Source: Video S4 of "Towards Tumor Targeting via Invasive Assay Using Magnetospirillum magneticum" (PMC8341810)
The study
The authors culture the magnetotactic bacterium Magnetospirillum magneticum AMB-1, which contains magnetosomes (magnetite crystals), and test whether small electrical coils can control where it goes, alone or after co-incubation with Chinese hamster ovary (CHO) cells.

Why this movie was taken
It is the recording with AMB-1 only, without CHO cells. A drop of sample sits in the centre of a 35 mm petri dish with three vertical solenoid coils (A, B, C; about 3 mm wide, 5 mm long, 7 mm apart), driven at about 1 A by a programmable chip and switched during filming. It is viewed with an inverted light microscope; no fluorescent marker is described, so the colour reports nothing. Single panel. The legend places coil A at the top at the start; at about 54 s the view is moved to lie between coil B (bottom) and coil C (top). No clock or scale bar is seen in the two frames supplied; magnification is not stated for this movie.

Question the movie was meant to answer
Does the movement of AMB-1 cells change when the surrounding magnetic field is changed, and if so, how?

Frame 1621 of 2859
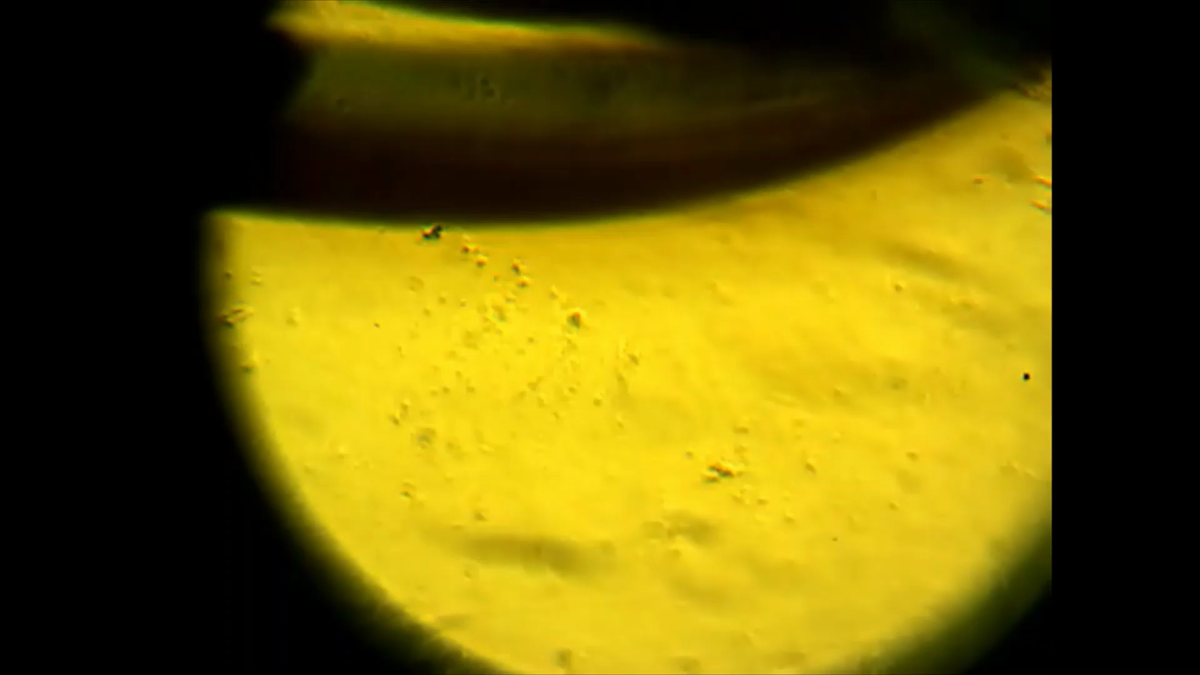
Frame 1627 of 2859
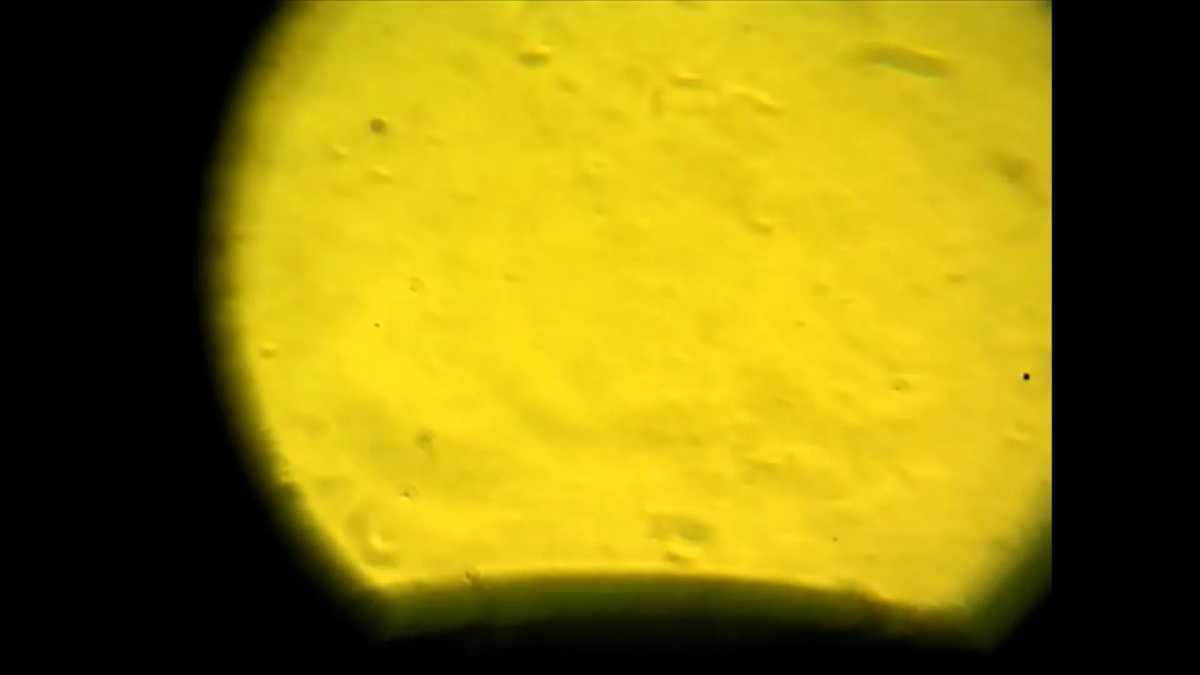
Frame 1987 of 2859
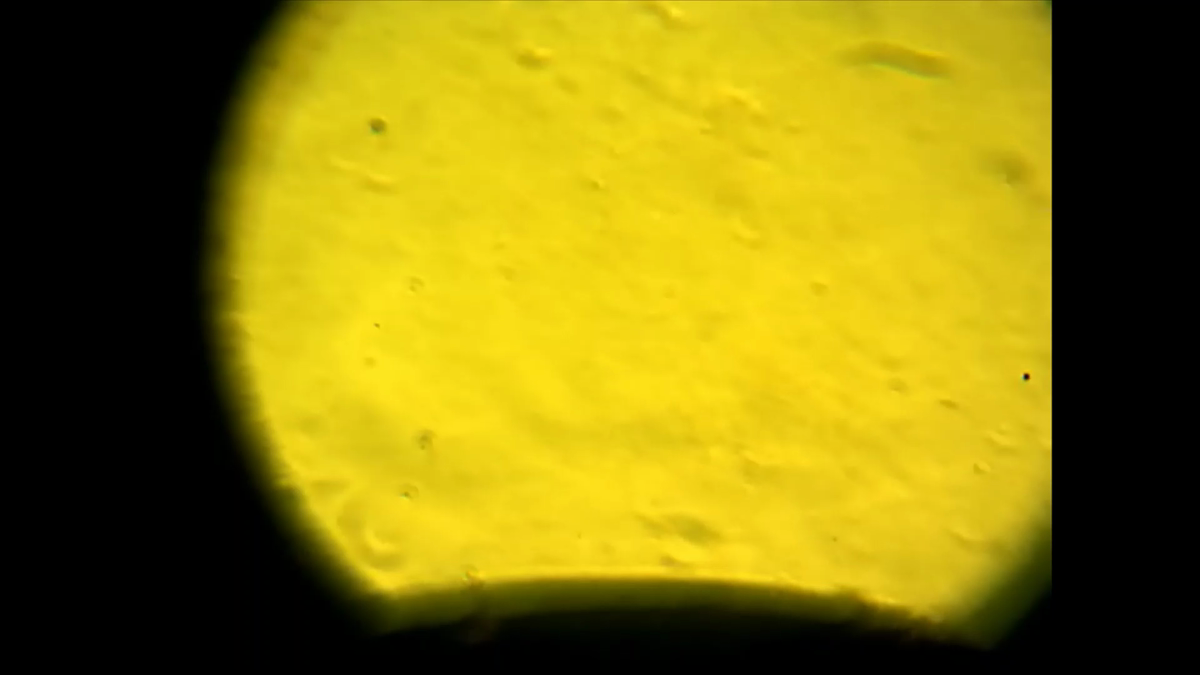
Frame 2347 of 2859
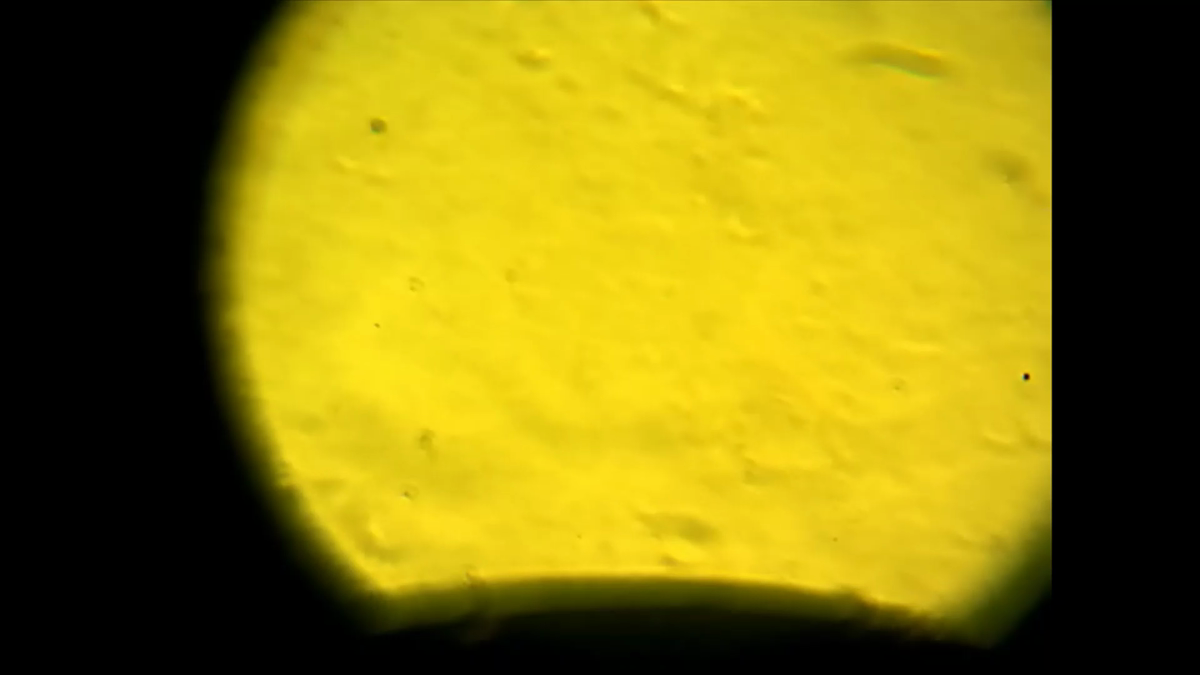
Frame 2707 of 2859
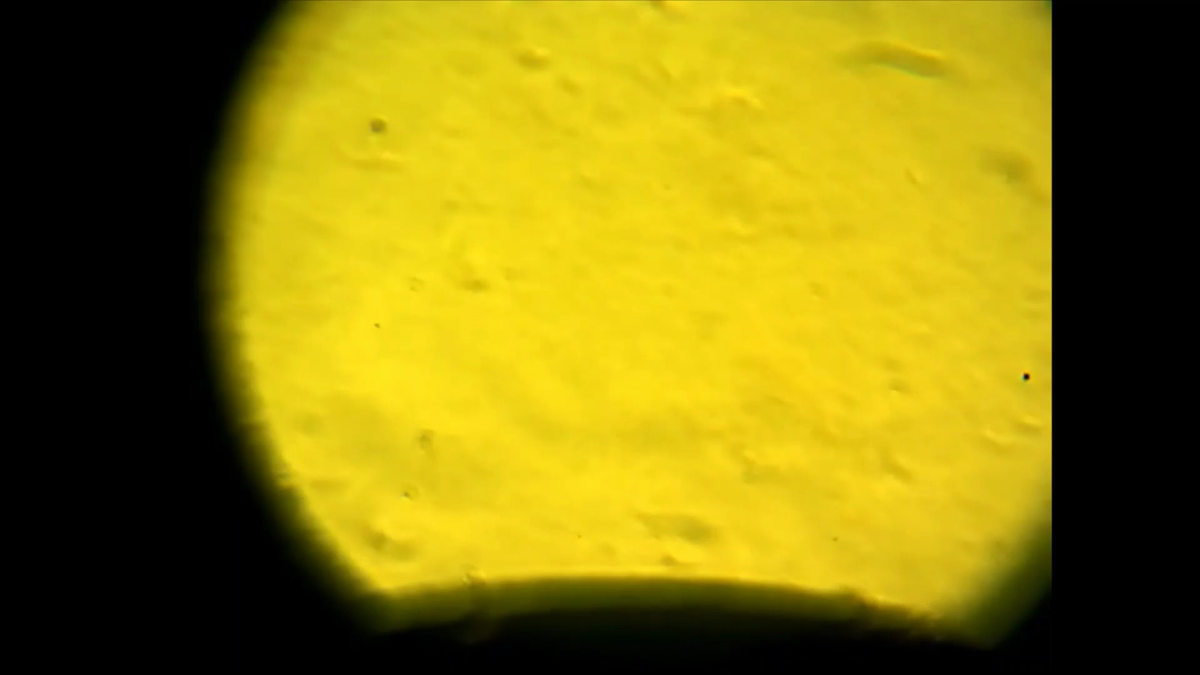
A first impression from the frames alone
The whole stream reorients along arcs lasting seconds, starting before the stated switch-off of coil B. Particles that had been approaching coil B or crossing its face curve round until all that can be followed recede. One turns over about 3.5 s without stopping, and regions near a corner of the coil lag behind. The turn is under way a second or two before the legend's 72 s (about frame 2160 at 30 frames per second). Torque on magnetosome chains would begin everywhere when the field changed, although large aggregates could turn slowly. A front that spreads from place to place, possibly ahead of the switch, suggests a circulation rearranging itself, a slow thermal response to the earlier change, or loose timing in the legend.

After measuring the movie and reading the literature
Drifting clumps turn before the stated magnet switch
In one recorded reversal, clumps between two magnet coils began turning when the lower coil jerked, nearly five seconds before the legend says it was switched off, and the place where two opposing streams met then swept out of view; the film cannot say whether moving liquid or magnetism turned them.

The cause of this turn cannot be settled from the film: there is no coil current record, no inert tracer, no depth scan and only one event. What can be settled is what moved and when.

The paper offers the movie as evidence that AMB-1 bacteria follow whichever coil is energised. The cut in the file falls at 54.1 s, as the legend says, so the two share a clock. The legend switches coil B off at 72 s, frame 2160. Motion along the coil axis changed sign before that in all eight image rows of the far half, from frame 2041 at mid-frame to 2141 at the far edge. The order with distance holds against shuffling (p 0.001), though its lower bound is shallow and the right third is weak. Four of seven tracked clumps turned from approaching coil B to receding; one did so through 90 degrees in 3.3 s without stopping. Three did not reverse this way, so 'all recede' is too strong.

The first picture needs one large correction. There were two streams, not one. The half nearest coil B was already moving away from it. The meeting line held still for about six seconds, then swept away from coil B and out of view.

A clue had been missed. At 67.3 s the edge of coil B jumped 1.1 pixels, the largest of 245 steps, while dish-fixed features hardly moved and the whole view briefly dimmed. Four of seven bends start within ten frames of it. I infer that this was the true switch or a hand on the leads, and that 72 s is a loose time. Against this, the far stream had already been slowing, a cruder edge measure found other steps, and dim material near the top turned only about frames 2161-2171.

For the mechanism, I lean narrowly to rearranged liquid: opposing streams, an ordered turn, dim material reversing, and Video 3 drift that swings without a stated switch. Magnetic turning is a close rival. The bends began nearly together at mid-frame, and some clumps ended almost antiparallel, as two-way swimmers on one field axis could. AMB-1 turns either left or right and could take seconds in a weak field.

The paper states the movement to the centre and the net reversal, not the front or timing. AMB-1 carried by convection is known elsewhere. The finding is mainly a caution: this movie alone does not separate magnetic steering from carrier flow.

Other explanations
1. Magnetic turning after a real switch at about 67.3 s, slowed by a weak field and large clumps: about 38%. For: 4 of 7 bends begin within 10 frames of the jump at 13-26 deg/s; afterwards P11 (-72 deg) is almost antiparallel to P1 (-251 deg) and P12 (-240 deg), as axial swimmers on a shared field axis could be. AMB-1 cells choose left or right in a U-turn and swim both ways along the field, so opposite turning senses do not exclude this. Published values give a relaxation time of about 1 s at 0.1 mT (my arithmetic). Against: half the field was already receding; P1 and P2, nearer coil C, bend 2-3 s later (P2 is large); P5 points sideways (5 deg) at 2121; dim material lags.
2. A spontaneous change of circulation, the jump a coincidence: about 8%. For: earlier slowing, Video 3. Against: the meeting line was steady for about 6 s before.
3. Camera, stage or compression artefact: under 3%. Dish features are still and the jump is off the 30-frame compression beat.
Self-driven bacterial magneto-convection is a possible flow driver, about 5% within the flow class; dense polarity-selected cells at a wall are not shown.

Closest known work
PMC8341810 (source, opened): same movie; reports the net reversal, not the front or the timing.
PMC7419309 (opened, passages): nearest for flow; AMB-1 in a field form plumes and convection cells whose back-flow carries cells. Differs: confined capillary, field across the walls, selected cells, no switched coils.
PMC3861366 (opened, passages): nearest for magnetic turning; AMB-1 U-turns after field reversal with left or right choice, mean speed 44 um/s. Differs: single cells, controlled field, no spatial order.
PMC8618690 (abstract opening only): magnetic concentration with drop Marangoni flow, for beads and tuberculosis bacteria.
Left as new: only the position-ordered reversal and its mismatch with the legend, in one event. Five searches found no such report.

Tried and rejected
Image shift as the cause: rejected. Turn starting farthest from coil B: rejected. Strictly monotonic front: not supported (y230 is later than y190; the right third is weak). My first argument that opposite turning senses exclude magnetism: withdrawn. Seeded tracks P3, P4, P7, P8, P10 and P13 locked on noise, were short or merged, and were unused, so the seven kept are a selected set of bright objects. Part 1 kept moving towards coil A with no reversal, so it gives no second test. A later upward surge (frames 2500-2800) may be one large object and was not used.

